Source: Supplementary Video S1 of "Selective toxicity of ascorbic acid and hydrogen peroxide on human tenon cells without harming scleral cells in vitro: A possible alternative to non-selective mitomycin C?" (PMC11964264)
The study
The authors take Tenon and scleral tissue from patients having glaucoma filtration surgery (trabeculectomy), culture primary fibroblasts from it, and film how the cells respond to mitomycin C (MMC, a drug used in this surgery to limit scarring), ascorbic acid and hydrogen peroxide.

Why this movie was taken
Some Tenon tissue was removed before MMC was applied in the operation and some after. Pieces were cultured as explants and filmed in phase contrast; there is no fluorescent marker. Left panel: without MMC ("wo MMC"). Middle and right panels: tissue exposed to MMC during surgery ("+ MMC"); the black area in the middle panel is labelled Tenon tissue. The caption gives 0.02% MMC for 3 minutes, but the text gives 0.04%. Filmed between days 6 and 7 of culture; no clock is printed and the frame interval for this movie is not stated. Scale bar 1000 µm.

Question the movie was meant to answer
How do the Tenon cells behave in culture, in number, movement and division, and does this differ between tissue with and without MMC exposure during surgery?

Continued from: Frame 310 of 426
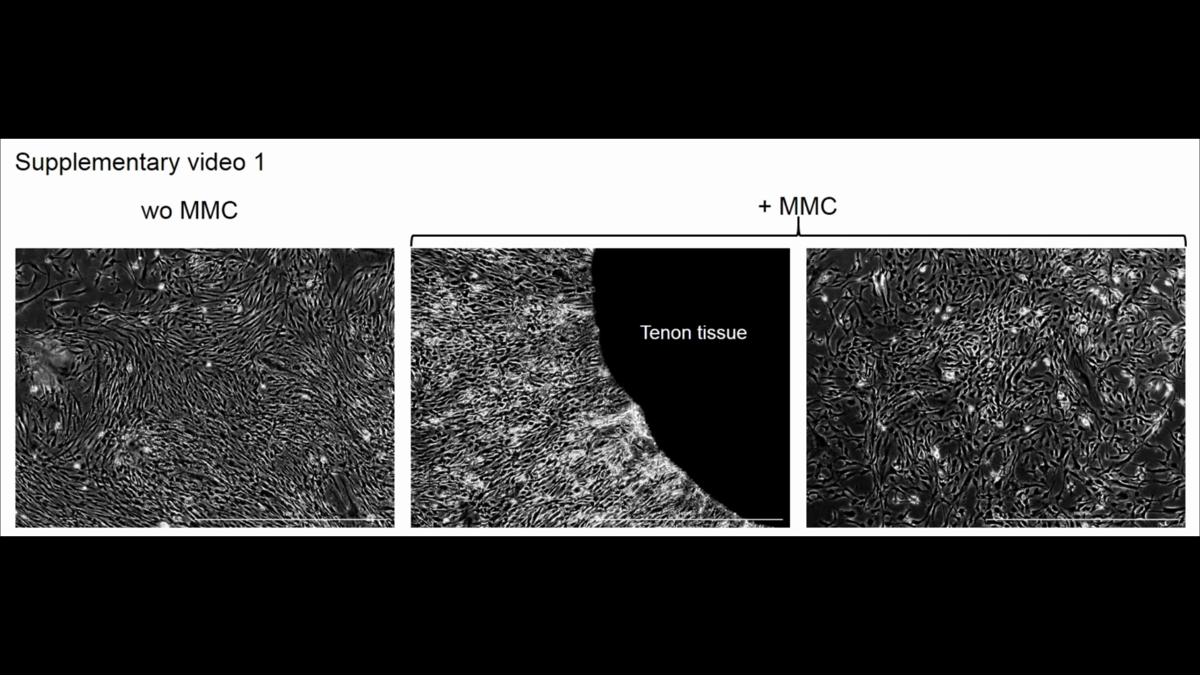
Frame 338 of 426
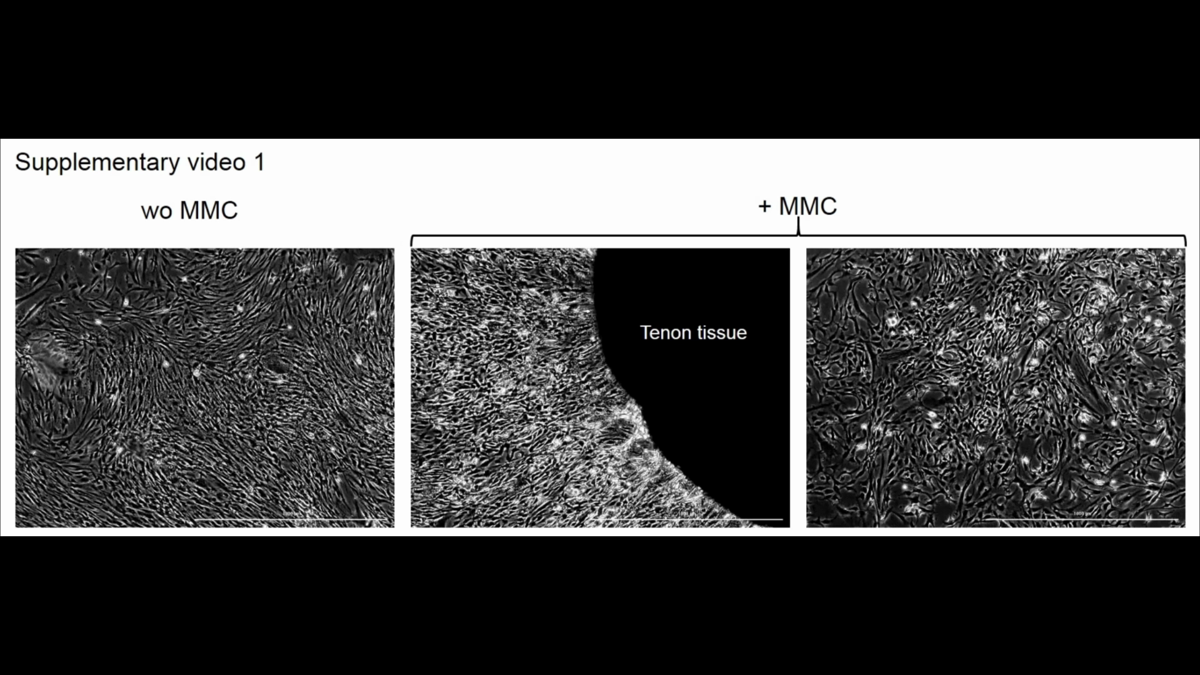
The piled fibroblasts beside the exposed explant are gathering into ridges around dark oval windows. One window enlarges through mid-interval, then partly closes, with smaller ones beside it. Spindles lie across its floor, so this is a place where the upper cells have thinned over a flatter layer rather than a hole in the culture. Crowded, contractile cells probably pull apart locally before neighbours creep back. The wider layer stays intact, so this looks like local remodelling rather than MMC-induced loss, but its cells keep losing the shared direction of the original stream.

In the other exposed field, a second bundle of long spindles forms obliquely to the persistent one, so alignment arises in patches. A string of bright, rounded cells appears early near a bare area and largely disappears, while others round up elsewhere. One ring-shaped cell elongates, cleaves and flattens as two, which shows that such brief rounding includes mitosis this late and makes widespread death unlikely.

Unexposed fibroblasts keep their aligned sheet and populate more ground beyond the margin, while the hazy body becomes less prominent. Bright, rounded cells are becoming fewer here as the bare ground runs out, as contact inhibition of division would predict.

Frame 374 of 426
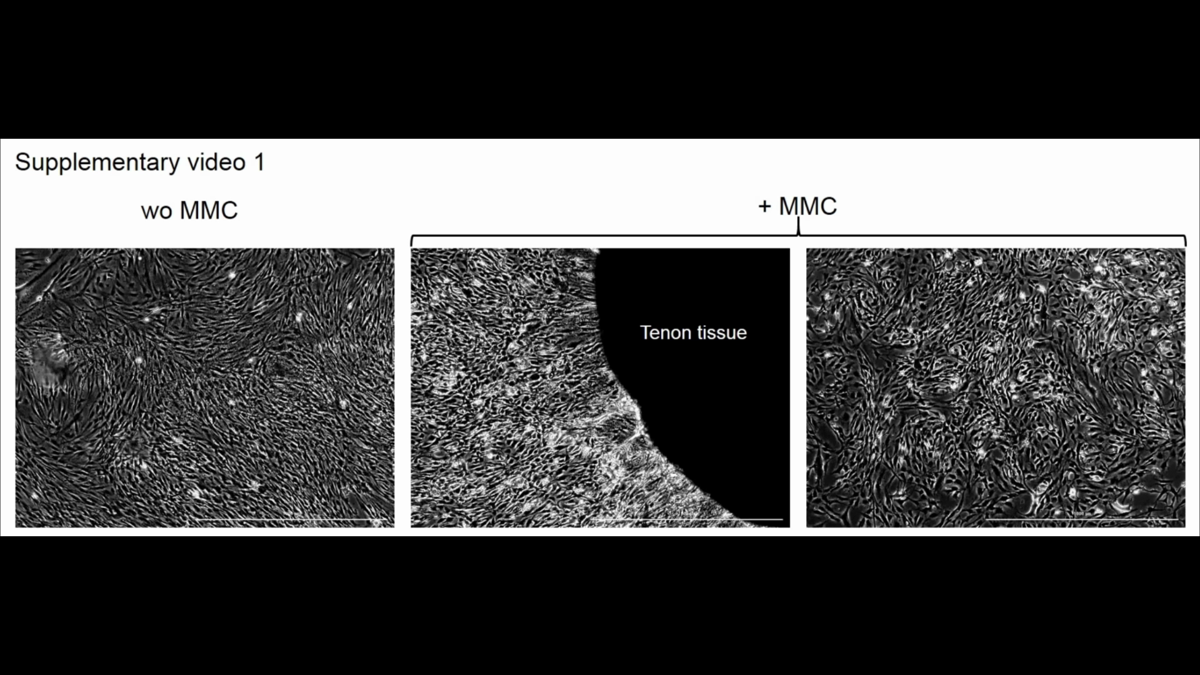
The fibroblasts in the exposed field away from the explant are packing into a more continuous layer while still dividing. Cells fill many remaining spaces in its upper and central parts; bright, rounded cells stay frequent, and two of them, beside remaining gaps, elongate and cleave before respreading. The second, oblique spindle bundle breaks up, so its alignment was temporary, while the original bundle loosens and broadens but keeps its orientation. Lower down, dark gaps open with bright, curled cells along their rims, then partly refill. Contractile cells pulling apart would do this, since tension persists even as density rises.

Beside the exposed explant, the largest window in the piled cells persists, with spindles crossing it, while the smaller ones shrink or are covered over, consistent with local tension and continued crawling. Outside this strip, cells are short and cross at many angles.

Unexposed fibroblasts now crowd closely around the hazy body, which looks more compact, and occupy most of the former margin. Rounded cells are uncommon in this closed sheet, though one still becomes a bright doublet and vanishes into the layer. Both conditions approach confluence here, but their starting arrangements differ.

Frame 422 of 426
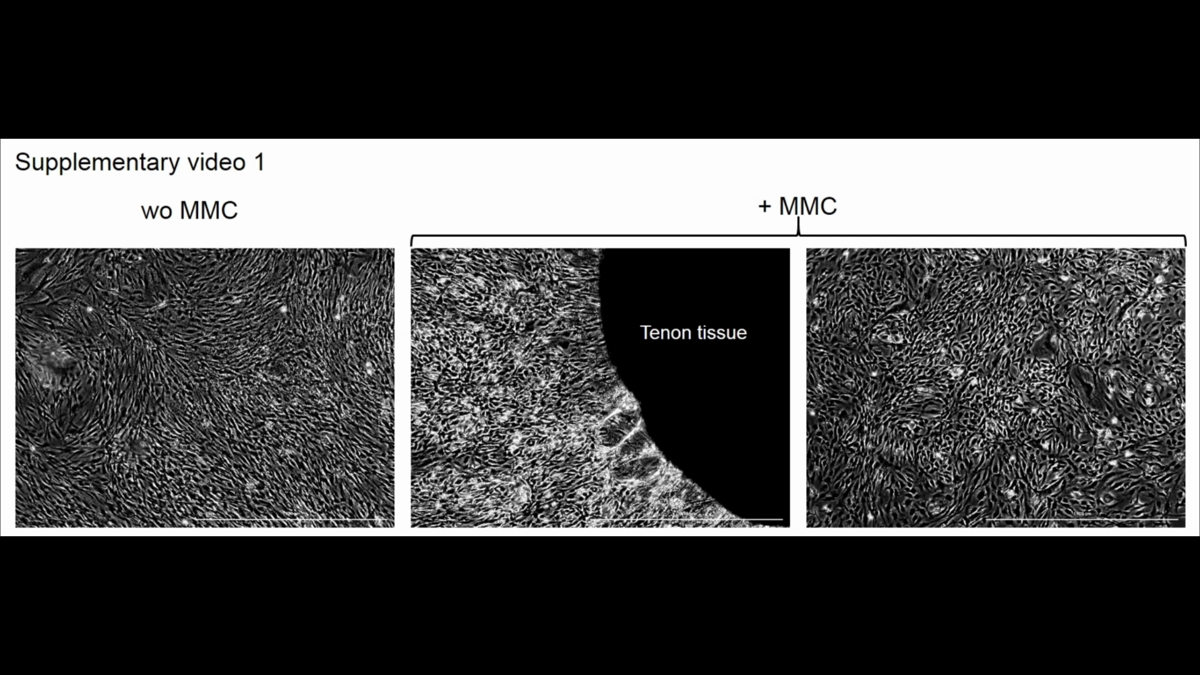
The piled fibroblasts along the exposed explant's edge are drawing together into cords. The remaining window enlarges and others open or reopen beside it, until a row of dark ovals, each floored by spindles, lies between bright ridges running outward from the tissue. Contractile cells anchored at the explant probably gather into tense bundles, perhaps along matrix they have deposited; neither tension nor collagen is measured here. Beyond them, the layer has lost most of the alignment with which it left the tissue, probably because cells now overlap and turn in several layers.

In the other exposed field, cells refill the lower gaps, bright, rounded cells become scarcer overall, and the persistent spindle bundle breaks into short remnants as neighbours move in. A ring-shaped cell still elongates and respreads as earlier dividing cells did, though its daughters are lost in the crowd. This field ends near confluence.

The unexposed sheet stays aligned while its hazy body shrinks, and rounded cells are about half as frequent as during its expansion, which fits contact inhibition. An occasional bright pair there suggests that division has not stopped.

Tenon cells from MMC-exposed tissue thus migrate, divide and become denser; unmatched fields cannot exclude a partial MMC effect.

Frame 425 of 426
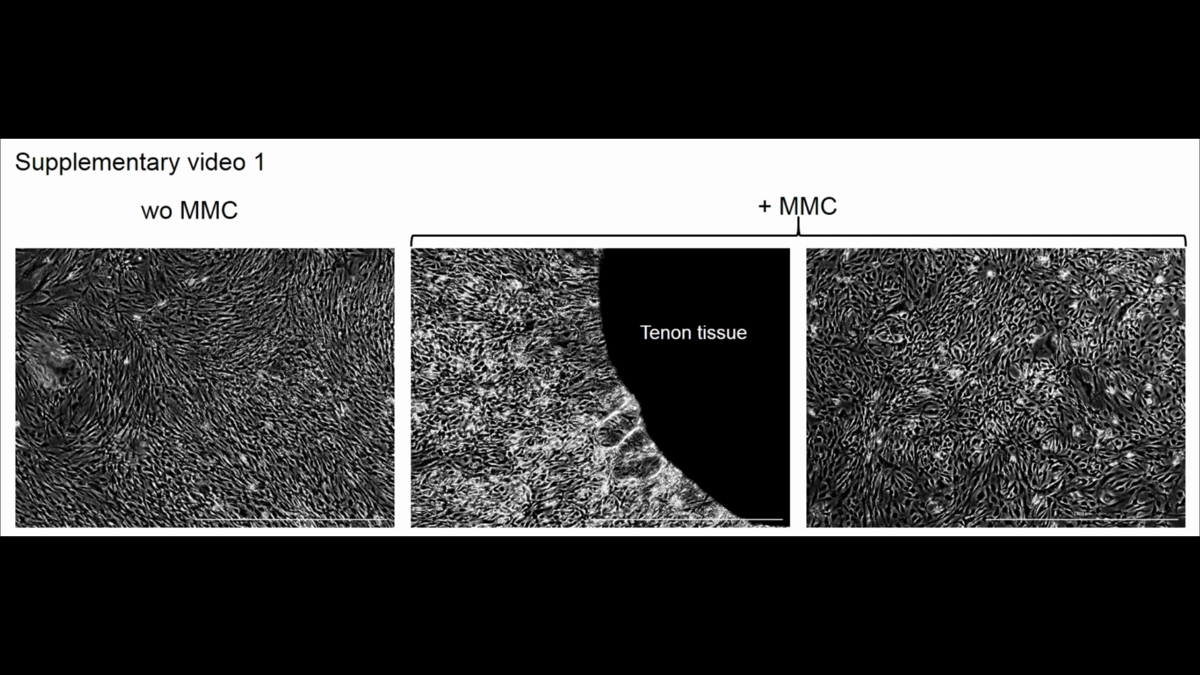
The fibroblasts are still exchanging places within nearly confluent layers, with no new change in behaviour. Several bright, rounded cells in the unexposed sheet vanish within a step or two and others appear among aligned neighbours, without visible debris. Most probably respread or divided, but this interval holds only one or two new images of each field, too few to follow a mother cell into daughters here.

Beside the exposed explant, spindles rearrange and a small gap near the tissue is partly covered, while the bright cords and dark windows persist. That stability suggests cells anchored to the tissue and one another can hold a structure while neighbours crawl past. In the other exposed field, cells encroach on a remaining gap and rounded cells change sites.

Exposed Tenon tissue thus still supplies motile fibroblasts at the end, and division was followed among them earlier; any MMC effect on its rate remains unmeasured.

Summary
Tenon fibroblasts leave an explant by gripping the dish, extending processes and contracting. The movie covers part of days 6–7 without a clock, so times are frame numbers. Outgrowth is established at frame 1, and the opening image is held until about frame 107. By frame 143, cells from MMC-exposed tissue stream into bare substrate, while unexposed cells spread past their margin, and cells in all three fields divide: they round up, become a doublet and respread, within about eight images. Between frames 175 and 247, the streams beside the exposed explant close their gap, and the unexposed sheet becomes denser and more aligned. From 247 to 338, the layer beside the explant mostly rearranges and starts losing its common direction, while the other exposed field keeps filling its spaces. In the unexposed sheet, rounded cells fall to about half their earlier frequency as bare ground runs out. By 422–425, that sheet and the other exposed field are nearly confluent, and cells piled at the explant edge have gathered into cords around dark windows.

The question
The cells are numerous, motile and dividing in both conditions. Exposed cells fill the front beside the explant (frames 143–247), and the other exposed field goes from a loose network to near confluence (frames 109–425). Mother cells can be followed into two daughters in the unexposed field (for example frames 151–158 and 157–167) and the exposed one (114–122, 226–236, 313–321); one dividing pioneer is seen at the explant's front (133–141). Surgical MMC therefore did not abolish outgrowth, movement or mitosis in the cells filmed. In the study's companion video, cultured Tenon cells bathed for 5 minutes in 0.04% MMC mostly survive at 34 hours but are mostly dead by 90 hours, so the dividing cells here probably received less drug, perhaps shielded within the tissue. Whether MMC slowed division or migration remains unanswered: fields, starting arrangements and distances from tissue are unmatched.

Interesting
First, piled cells at the exposed explant's edge form cords around dark windows floored by spindles (from about frame 286 to 425). Tension between tissue-anchored cells could gather them, perhaps along deposited matrix. The pattern is clear; the cause is a guess. Laser cutting, myosin inhibition and collagen staining would test it.

Second, order changes in opposite directions. The unexposed sheet becomes steadily more aligned (frames 143–338), whereas the layer beside the exposed explant starts aligned and loses about half of its local alignment by 425; the other exposed field stays poorly aligned. MMC might alter cell shape or alignment, but layering near tissue, density history, donor or position could explain it, and I have low confidence in a drug effect. Orientation and cell-layer measurements in donor- and density-matched cultures would separate these.

Third, rounded cells become scarcer in the unexposed sheet after about frame 250 but stay frequent in the other exposed field until late. Contact inhibition in the earlier-filled sheet is the simplest reading; slowed or failed mitosis after MMC is another, and one exposed cell does stay raised without dividing from about frame 184 past 225. Nuclear labelling, with mitosis timed cell by cell, would distinguish them.

